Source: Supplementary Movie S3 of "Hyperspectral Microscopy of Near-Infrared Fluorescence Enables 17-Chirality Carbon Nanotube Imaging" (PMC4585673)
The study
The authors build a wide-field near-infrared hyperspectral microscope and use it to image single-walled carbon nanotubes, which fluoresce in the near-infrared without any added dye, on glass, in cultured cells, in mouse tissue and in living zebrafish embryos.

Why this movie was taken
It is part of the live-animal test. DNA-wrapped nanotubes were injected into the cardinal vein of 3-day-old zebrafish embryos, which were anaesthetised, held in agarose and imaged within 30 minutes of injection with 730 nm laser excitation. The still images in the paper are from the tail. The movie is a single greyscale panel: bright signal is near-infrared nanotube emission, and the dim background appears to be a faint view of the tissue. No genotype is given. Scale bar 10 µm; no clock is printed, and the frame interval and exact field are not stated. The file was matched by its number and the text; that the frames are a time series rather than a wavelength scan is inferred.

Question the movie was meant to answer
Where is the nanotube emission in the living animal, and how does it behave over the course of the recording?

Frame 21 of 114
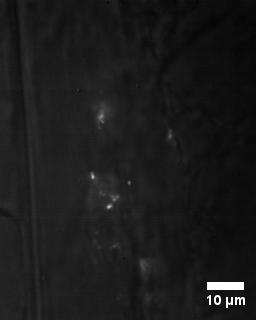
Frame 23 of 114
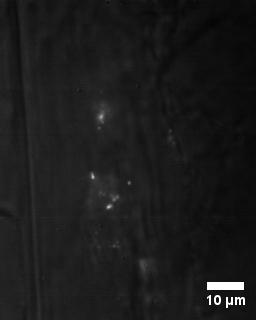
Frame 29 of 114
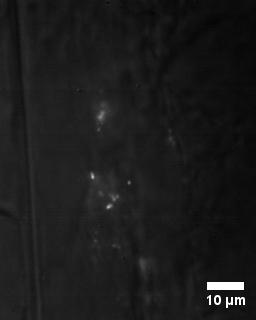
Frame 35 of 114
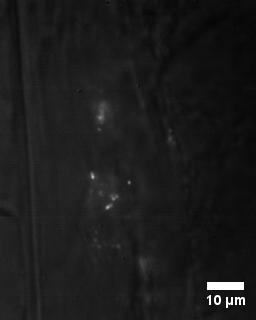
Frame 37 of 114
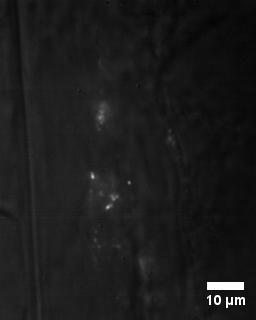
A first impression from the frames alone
A held nanotube repeatedly advances against the flow of the adjacent vessel. Seen: the spot steps about 0.7 µm within about one frame at frames 20-21, then creeps on with small shifts mainly across frames 50-76, totalling about 2.4 µm. All of this runs opposite to the neighbouring blood streaks and none clearly reverses, while nearby bright spots stay fixed. Established knowledge: drag on a wall-attached particle pushes it downstream. Inference: the upstream ratchet-like movement fits a crawling cell, retrograde membrane flow, or transport inside a cell. Endothelial cells in other work can polarise and migrate against flow, but nothing here identifies the holder.

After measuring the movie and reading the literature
Nanotube spot hops along vessel, probably inside cell
One glowing nanotube spot beside a blood vessel in a live zebrafish really does shift about 2 micrometres opposite to that vessel's blood flow, in a hop and a slower run, but other spots in the same field move both with and against it, so ordinary cargo transport inside a cell is the likeliest, though untested, cause.

Limits first: this is one spot in one fish, with no cell marker, clock or stopped-flow control. Its cause is inferred.

Nanotubes injected into a three-day zebrafish collect as bright spots along the tail vessels. The first reader noticed one isolated spot moving opposite to nearby blood. That movement is real. Fitted in all 114 frames, it travels 2.4 µm up the image (2.0 µm relative to a bright neighbour), with a 0.73 µm hop around frames 19-22, a long pause, and a run of about 0.9 µm across frames 64-76. Camera specks stay put, tissue drifts only 0-0.4 µm, and the spot keeps its width.

Blood in the right-hand vessel moves down by about 14 µm per frame, so the spot does move against it. The left-hand vessel flows up, more weakly measured. Flow immediately beside the spot could not be resolved.

The reader's contrast, that neighbours stay fixed, fails. In the adjacent rounded area a spot runs about 4.5 µm down in frames 3-10, and a spot on the same path later runs about 5.5 µm up. I cannot prove they are the same particle.

The evidence against a purely chance direction deserves equal weight. Of 25 linked spots, 16 end higher and 9 lower (p = 0.23); beyond 1 µm it is 5 up and 1 down, with some identity switches. A spot on the outer margin also moves upstream about 2.2 µm while two neighbours stay still, and the outer spots change at frames 21-23, close to the target's hop. The right-hand tissue does not shift then. An upstream lean is therefore neither shown nor excluded.

The best reading is pause-and-run transport of nanotube cargo inside a vessel-wall or nearby cell. The paper places nanotubes within vessel-wall cells and says the movie suggests endothelial uptake. Scaling by a published mean vein speed gives roughly 0.5 µm/s for the run, near measured lysosome speeds, but about 3.6 µm/s for the hop, which may be an elastic release; faster published vein speeds would raise both. Crawling cells are too slow on any of these scalings.

Such runs, reversals and stops are known for DNA-coated particles in cultured cells, and nanoparticle uptake by zebrafish vein endothelium is known. I found no motion analysis in the source passages, Fig. 4 or Fig. S12. The other two movies are wavelength scans. What is left is a modest in-vivo example of a familiar process.

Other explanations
1. Flow-linked upstream bias of cargo, about 9%. For: 2 margin spots go upstream; 5 of 6 net moves beyond 1 µm are up. Against: 16 of 25 is p = 0.23; a 4.5 µm run with the right vessel's flow; the left vessel flows the other way.
2. Crawling endothelial cell or macrophage carrying the spot, about 4%. For: net upstream progress. Against: neighbours do not move together; implied speed far above crawling (inference); caudal vein plexus endothelium is reported as not polarised against flow (PMC4895482).
3. Retrograde membrane or actin flow, about 4%. For: steady slow phase; two margin spots. Against: the one-frame hop; fixed neighbours on the outer margin.
4. Wall-tethered particle recoiling or switching anchors, or a shared mechanical twitch, about 8%. For: abrupt hop, with outer spots changing at frames 21-23. Against: the long run; right-hand tissue still at that time; no link to passing blood.
5. Drag by the left vessel's upward flow, about 2%. For: direction. Against: the spot lies at the right vessel's margin.
6. Depth, drift or spot-swap artefact, about 3%. For: drift up to 0.4 µm; a swap between two particles at frames 20-21 is not strictly excluded. Against: stable width, no spot left at the old position.

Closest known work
Nearest: PMC5460036 (opened by passages): DNA-coated gold particles in cultured cells show directed runs, back-and-forth motion and stops, reduced by nocodazole. What is left as new is only the in-vivo setting, the nanotubes, and one track against a measured neighbouring flow.
PMC4585673 (source; opened): same movie, endothelial uptake suggested; no motion analysis found.
PMC3908945 (opened): lysosome runs both ways in culture, medians about 0.6 µm/s.
PMC9665412 (opened): zebrafish caudal-vein scavenger endothelium clears nanoparticles through Stabilin-2, imaged 1 h after injection; passages read do not concern motion.
PMC4895482 (opened): arterial endothelium polarises against flow; posterior cardinal vein and caudal vein plexus mostly do not. Whole cells over hours, not spots.
PMC9251365 (opened): vein peak speeds near 1 mm/s at 3 days.
PMC6579510 (abstract only): pause-and-run mitochondria in zebrafish axons.

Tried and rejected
Automatic links on the outer margin switch identity, so the a check values there were not used; a check re-read that margin by peak position. First flow estimate in vertical bands was dominated by fixed spots, replaced by slanted, masked bands. Strips beside the spot gave no flow direction. First search for the interior spot locked onto the bright upper-left spot; redone along a line, where identity is lost in frames 62-69, so the down-run and up-run may be different particles. Automatic linking misses the fast down-run of frames 3-10, so the 25-spot count under-represents fast moves. First tissue-drift script failed, rerun with an imposed 2 px shift recovered. Steps against passing blood: none found, no positive control. No zebrafish nanotube tracking paper found. My first draft called the direction simply incidental; the counts in checks narrowed that.

